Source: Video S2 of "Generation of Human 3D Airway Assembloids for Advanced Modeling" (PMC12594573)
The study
The authors grow airway organoids from adult stem cells of healthy human donor lung tissue. They mix cells of these organoids 1:1:1 with lung fibroblasts from the same tissue source and a human umbilical vein endothelial cell line (HUVEC/TERT2, carrying GFP). The mix is seeded without added matrix in low-attachment U-bottom wells, to form 3D "assembloids".

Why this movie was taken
It is part of the functional checks on the living model. The text cites Video 1 for airway organoids and Videos 2 and 3 for assembloids, so the large rounded object should be one assembloid; the caption gives only the video number. The view is a single greyscale panel that appears to be transmitted light, with no visible fluorescent marker, so the three cell types are not told apart by colour. No drug treatment is mentioned for this movie. Culture day, frame interval and playback speed are not given; the paper checked function at days 8, 16 and 24. Printed scale bar 90 µm.

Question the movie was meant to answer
Is there any movement in or on the assembloid that could reflect ciliary activity, and if so, where?

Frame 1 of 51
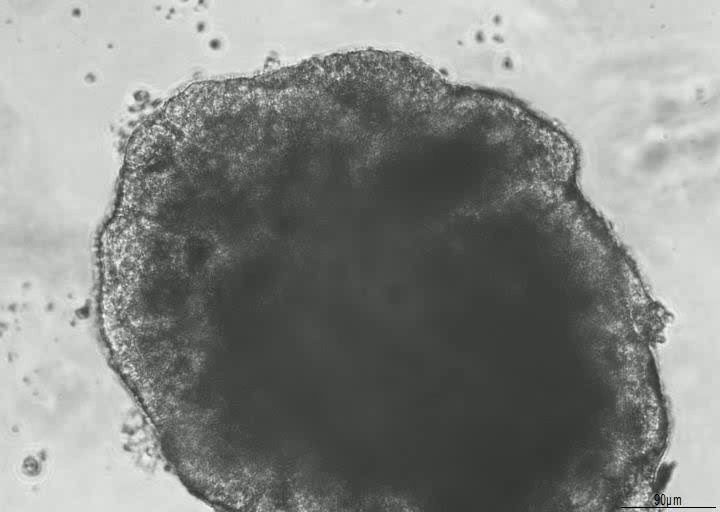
This assembloid is a self-organised piece of human airway tissue. Airway epithelial cells should supply the lining, with fibroblasts supplying matrix and support and endothelial cells the vascular component, although transmitted light cannot tell them apart here. In the airway, multiciliated cells carry hundreds of motile cilia, each about 6–7 µm long, on their apical surface. Dynein motors burn ATP to bend them, typically around ten times per second, and their coordinated strokes drive mucus along. The movie asks whether such beating occurs here, and on which surface. In other airway cultures, epithelium grown without embedding matrix often turns its apical side outward, so cilia could face the medium, but they could also line internal cavities.

At the start, the cells have compacted into one cohesive, gently lobed body over 500 µm wide, with a continuous smooth border suggesting a sealed outer cell layer. The core is too thick to pass much light, so only the granular rim can be read. A faint fringe follows the left flank; it could be cilia or merely the defocused edge of a curved surface. Rounded cells and fragments, probably shed or never incorporated, cling to the border and lie nearby, and could reveal flow if cilia drive it. One still frame cannot show beating.

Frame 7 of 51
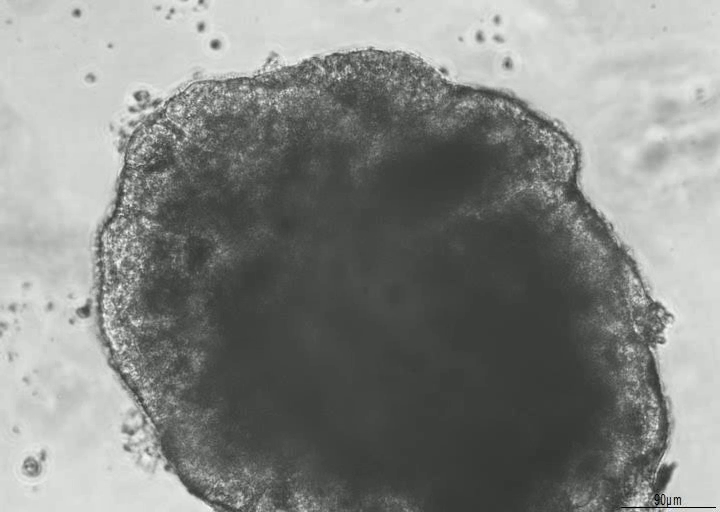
The assembloid itself stays still while parts of its surface are already active. Its lobes and border hold position to within about a micrometre, so the tissue is neither contracting nor rotating. A small cell or fragment tethered to the upper border, however, changes posture in every frame, from an open ring to a lower, slanted form, far more than the empty medium or its free neighbours flicker. Something local is pushing it, and cilia on the epithelium below could do so.

The fringe on the left flank is also active along a stretch of roughly 30 µm. It is about 8 µm deep, close to the 6.9 µm measured for human airway cilia (PMC2790614), and its light and dark pattern changes from one frame to the next while the border behind it stays put. That is what beating cilia sampled too sparsely would look like, although no single cilium or stroke is resolved.

The smallest particles in the medium drift by about 2–4 µm, away from the left flank and toward the right one, while most larger free cells barely move. A weak current is therefore present, and opposite directions rule out simple stage drift.

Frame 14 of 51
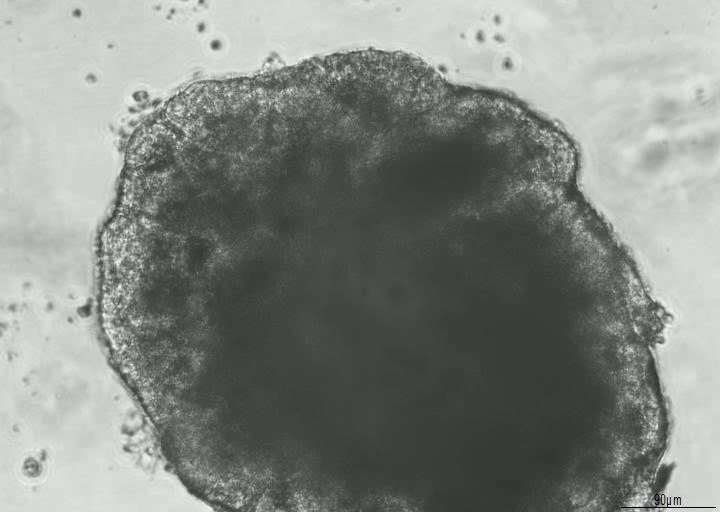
Fluid is moving beside the assembloid, although the tissue stays mechanically quiet. At the lower left border a small particle comes into view at the surface around frame 8 and is carried outward and along the flank at about 2 µm per frame. At the upper right another small particle, first seen at the border around frames 7–9, heads straight out at about 1 µm per frame, following one already further along the same line. Two particles on one path suggest a current more than independent wandering, and outward-facing cilia are a plausible driver. Larger free cells hardly move, perhaps because they rest on the well bottom or lie outside the current.

The tethered cell or fragment on the upper border is low and faint in frames 8–11, then rounds up into a ring with a bright centre in frames 12–14, while its base stays put. Its neighbours do not change with it, so a focus shift is unlikely and local pushing fits better. The left fringe keeps flickering from frame to frame over the same short stretch. Lobes, shoulder fold and border hold still, so contraction and rotation remain unlikely.

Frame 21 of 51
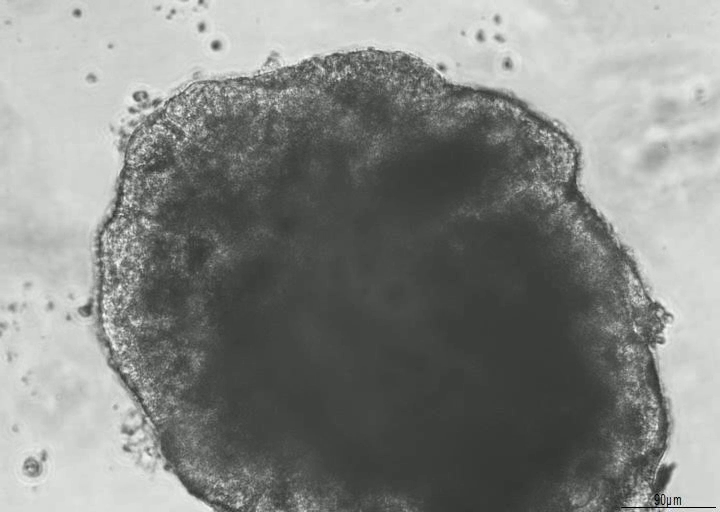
The current beside the lower left border now bends. The small particle that came off this flank is carried along it and then starts to turn, staying within a few tens of micrometres of the tissue. A path that curves so close to the surface points to a local driver such as a patch of cilia, because convection through the whole well would probably act over a broader scale. At the upper right the two small particles continue straight outward one behind the other.

The tethered cell or fragment on the upper border stands up as a tall open ring around frames 17–18 and is flatter and less distinct by frame 21, while its base stays attached. A reversible change fits local rocking better than steady detachment, and cilia beneath it could cause that, although no regular cycle can be followed. The fringe patch on the left flank goes on flickering faster than the frames can follow.

The cleft-like fold inside the upper left shoulder and most of the rim stay in register, so the tissue itself is not contracting. Beneath the upper border, close to the tethered cell, a patch of granules does shift, which may mean movement inside the tissue or on the face lying above or below it.

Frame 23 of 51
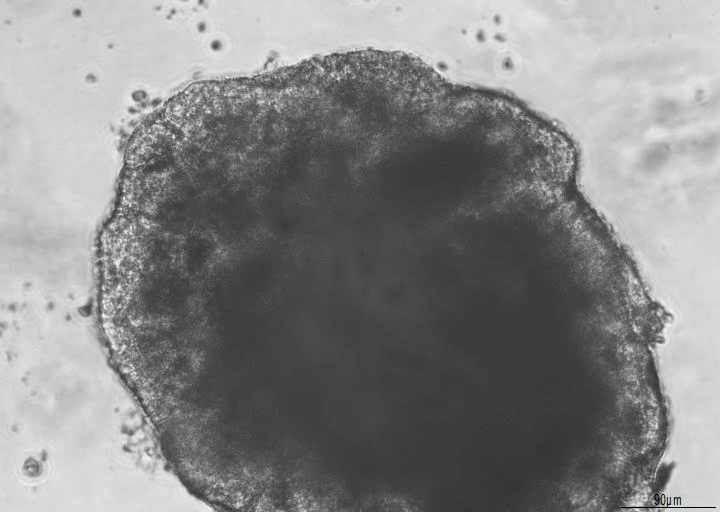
The small cell or fragment tethered to the upper border keeps changing its posture. Over three successive frames its outline goes from broad and low to narrower, darker and more slanted, while its base stays on the same spot of the surface. The border beneath it and the free cells above do not change with it, so a whole-field focus shift is unlikely. Something is nudging it locally, and cilia on the epithelial cells below could do this, although no individual cilia or regular cycle can be seen.

One rounded cell at the upper left shoulder changes quickly in the same frames, from a two-lobed look to a ring with a bright centre, while the tissue beside it holds still. It is probably being turned or jostled in place.

At the lower left the drifting particle is now curving back toward the border, as expected in a small eddy. The flicker of the fringe on the left flank continues. The fold holds still, so the tissue is not contracting, and the activity remains a matter of patches on and just under its surface.

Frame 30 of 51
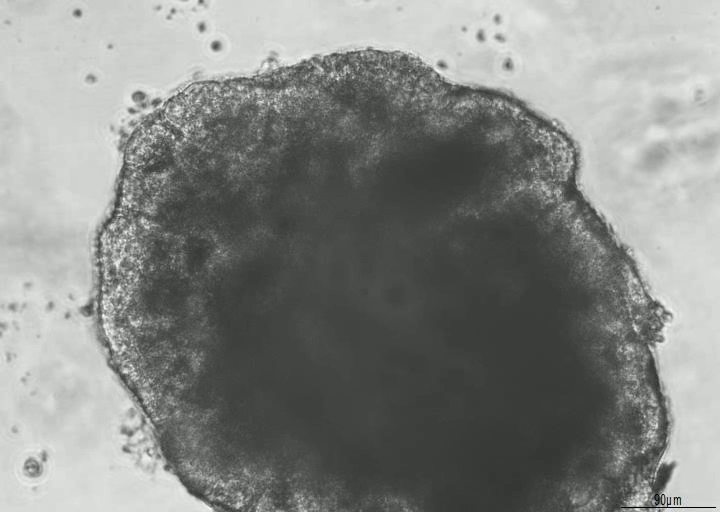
The eddy at the lower left completes its turn. The small particle that left this flank curls back, reaches the clump of attached cells just below its starting point around frames 28–30, and can no longer be followed. Its path is over 40 µm long around a loop only about 20 µm across, which is recirculation beside the surface and not simple outward drift or settling. A patch of outward-facing cilia could drive it, though a self-propelled particle is not excluded.

The small cell or fragment on the upper border is still being moved about its attachment. Its dark, slanted profile fades to a low form at frame 25 and rounds up again from frame 26, with a bright centre by frame 28, while its base and the border beneath stay fixed. Such a return favours reversible rocking over gradual detachment, and no regular rhythm can be followed.

The dark cell beside the left flank edges slightly closer to the border, next to the fringe patch that keeps flickering from frame to frame. A small particle further out moves away from the same flank, so fluid or cells travel both ways there. The shoulder fold stays in register, so the tissue is not contracting.

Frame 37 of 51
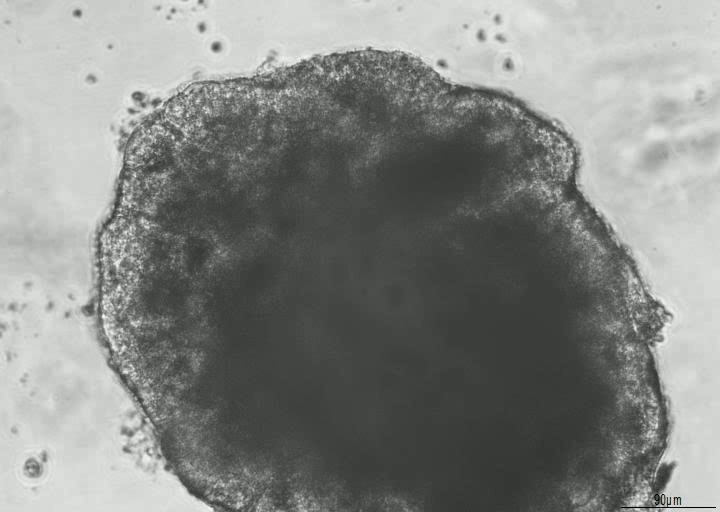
The small cell or fragment on the upper border keeps changing posture on a fixed base. It varies between a more upright, bright-edged profile and a lower one over successive frames, ending flatter and less distinct. Its attachment stays in place, so this still looks like local rocking rather than detachment. The order is irregular, as expected if a fast ciliary beat were sampled too sparsely, but irregular nudging would look the same. Brownian rocking of something roughly 15 µm wide should be slow, so it fits only if frames are far apart or the moving part is much smaller.

The tissue just beneath this stretch of border is unusually busy, its granules changing from frame to frame more than in most other parts of the rim. Cilia in a small cavity or on a face in the light path could do this, but so could movement within the cells.

One rounded cell on the upper left shoulder becomes smaller, darker and off-centre, as if being turned. The left fringe goes on flickering, and small particles still drift outward at the upper right and left and inward at the right flank, so a weak current persists. The shoulder fold holds, and there is no contraction.

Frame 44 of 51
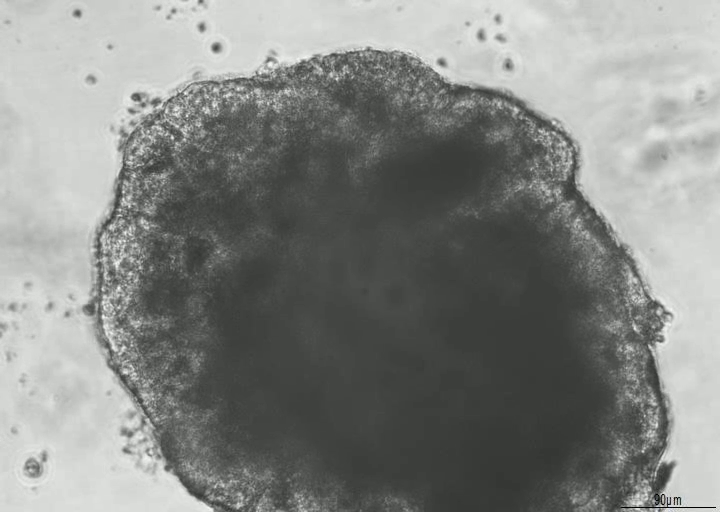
A second small particle leaves the lower left border, coming into view around frames 39–40 within a few micrometres of where the first one appeared, and is carried outward at the same speed of about 2 µm per frame. Repetition at one site and one speed favours a standing current over a self-propelled particle, and a patch of outward-facing cilia could maintain it.

The small cell or fragment on the upper border is still being rocked on a fixed base. It is narrow, dark and slanted in frames 40–41, then finishes upright and compact with a bright centre, a form it has taken before. This repeated return without detachment continues to favour local pushing, plausibly by cilia on the epithelium below, although none is resolved and no beat rate can be read.

The cells attached to the right flank keep their shape and arrangement, so not every attached cell is agitated. The left fringe patch goes on flickering and the small particles at the upper right keep moving outward, while the shoulder fold and border hold still apart from a shift of about a micrometre. Any ciliary activity therefore seems patchy, with local currents but no tissue contraction.

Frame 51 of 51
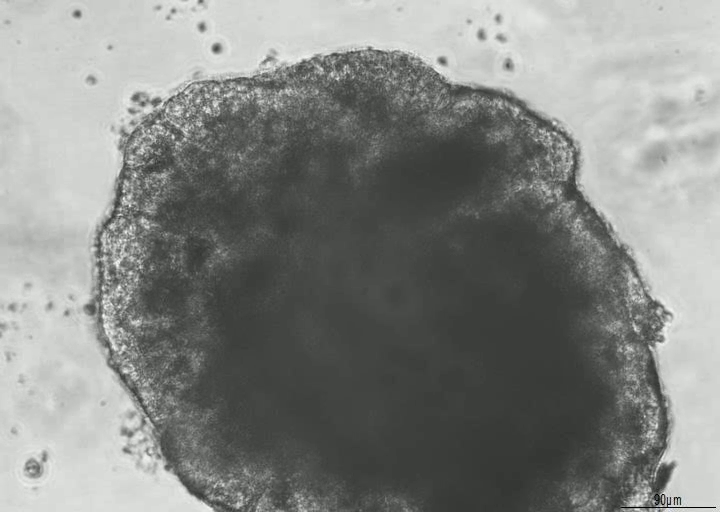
The assembloid ends as it began, a mechanically quiet tissue with local agitation at its surface and a weak current beside it. The second particle at the lower left continues outward, about 22 µm from where it appeared, and so far does not curl back as the first one did; a slightly different starting position in an eddy could explain this. The cell or fragment on the upper border drops again from its upright, bright-centred posture to a broader, lower one without detaching. The right-flank cluster is unchanged.

One rounded cell at the upper left shoulder goes from dark and compact to broader and paler while its neighbours hold still, so it is probably being turned or reshaped where it sits.

The shoulder fold and the border stay in place, and the fringe on the left flank flickers to the end. Overall, the movie supports patchy activity at the outer surface, most convincingly at the left fringe, the upper border and the lower left eddy. Outward-facing beating cilia are the likeliest common cause, but no cilium or beat rate is resolved; high-speed imaging at a known frame rate, with cilia staining, would test this.

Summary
The assembloid behaves as a quiet tissue with local activity at its surface and a weak, structured current beside it. In human airways, multiciliated epithelial cells beat apical cilia, powered by dynein, to move mucus. Here, lobes, border and shoulder fold hold position to within about a micrometre from frame 1 to 51, so the tissue neither contracts nor rotates visibly. Three places are active throughout. An attached cell or fragment on the upper border changes posture in nearly every frame on a fixed base. A stretch of fringe on the left flank, roughly 30 µm long and 8 µm deep, flickers faster than the frames can follow. Granules beneath the upper border shift more than in most of the rim.

Small particles show the current. At the lower left one appears at the border around frame 8, loops round and returns to the attached cells around frames 28–30; a second leaves nearly the same spot at frames 39–40. Both travel about 2 µm per frame. At the upper right two small particles move outward along one line, by about 23 and 42 µm, and a cell by the border moves outward by about 11 µm. The dark left-flank cell approaches the border by about 8 µm. Most larger free cells move only a few micrometres. No clock is shown, so only frame times can be given.

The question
Yes for movement, partly for cilia. Motion occurs on the outer surface (left fringe and upper-border fragment, all frames), beside it (lower left eddy, frames 8–30 and 40–51; upper right outflow, frames 1–51), and apparently just beneath the upper border. The fringe has about the depth of human airway cilia, 6.9 µm in other work (PMC2790614), and flickers while the border behind it is still, as undersampled beating would. Opposite directions beside a stationary tissue argue against stage drift, and a loop about 20 µm across argues against convection or settling. Outward-facing cilia would explain all of this, and matrix-free airway organoids elsewhere do carry beating cilia on their outer side (PMC9089294). However, no cilium, stroke or beat rate is resolved, and the opaque core hides any deeper cavities.

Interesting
1. The lower left eddy sends two particles out from almost one spot at one speed, but only the first curls back within the movie. A standing current driven by a patch of cilia would do this. I am sure of the paths, fairly confident of flow, less so of cilia. In the paper's other assembloid movie (Video S3), particles also travel past the border. Bead tracking at a known frame rate, with and without ciliary beating suppressed and beside a fixed assembloid, would test it.

2. The flickering fringe occupies only a short stretch of the left flank. Ciliated cells may be clustered there. Confidence in the flicker is high, in cilia moderate. High-speed imaging followed by acetylated tubulin staining of the same site would decide.

3. The upper-border fragment rocks directly beside tissue whose granules also shift. It may sit on a ciliated patch, or itself be a shed ciliated cell, and the granules may lie over a small ciliated cavity. The motion is clear, its meaning speculative. Focusing through this site at high speed, then sectioning it, would help.

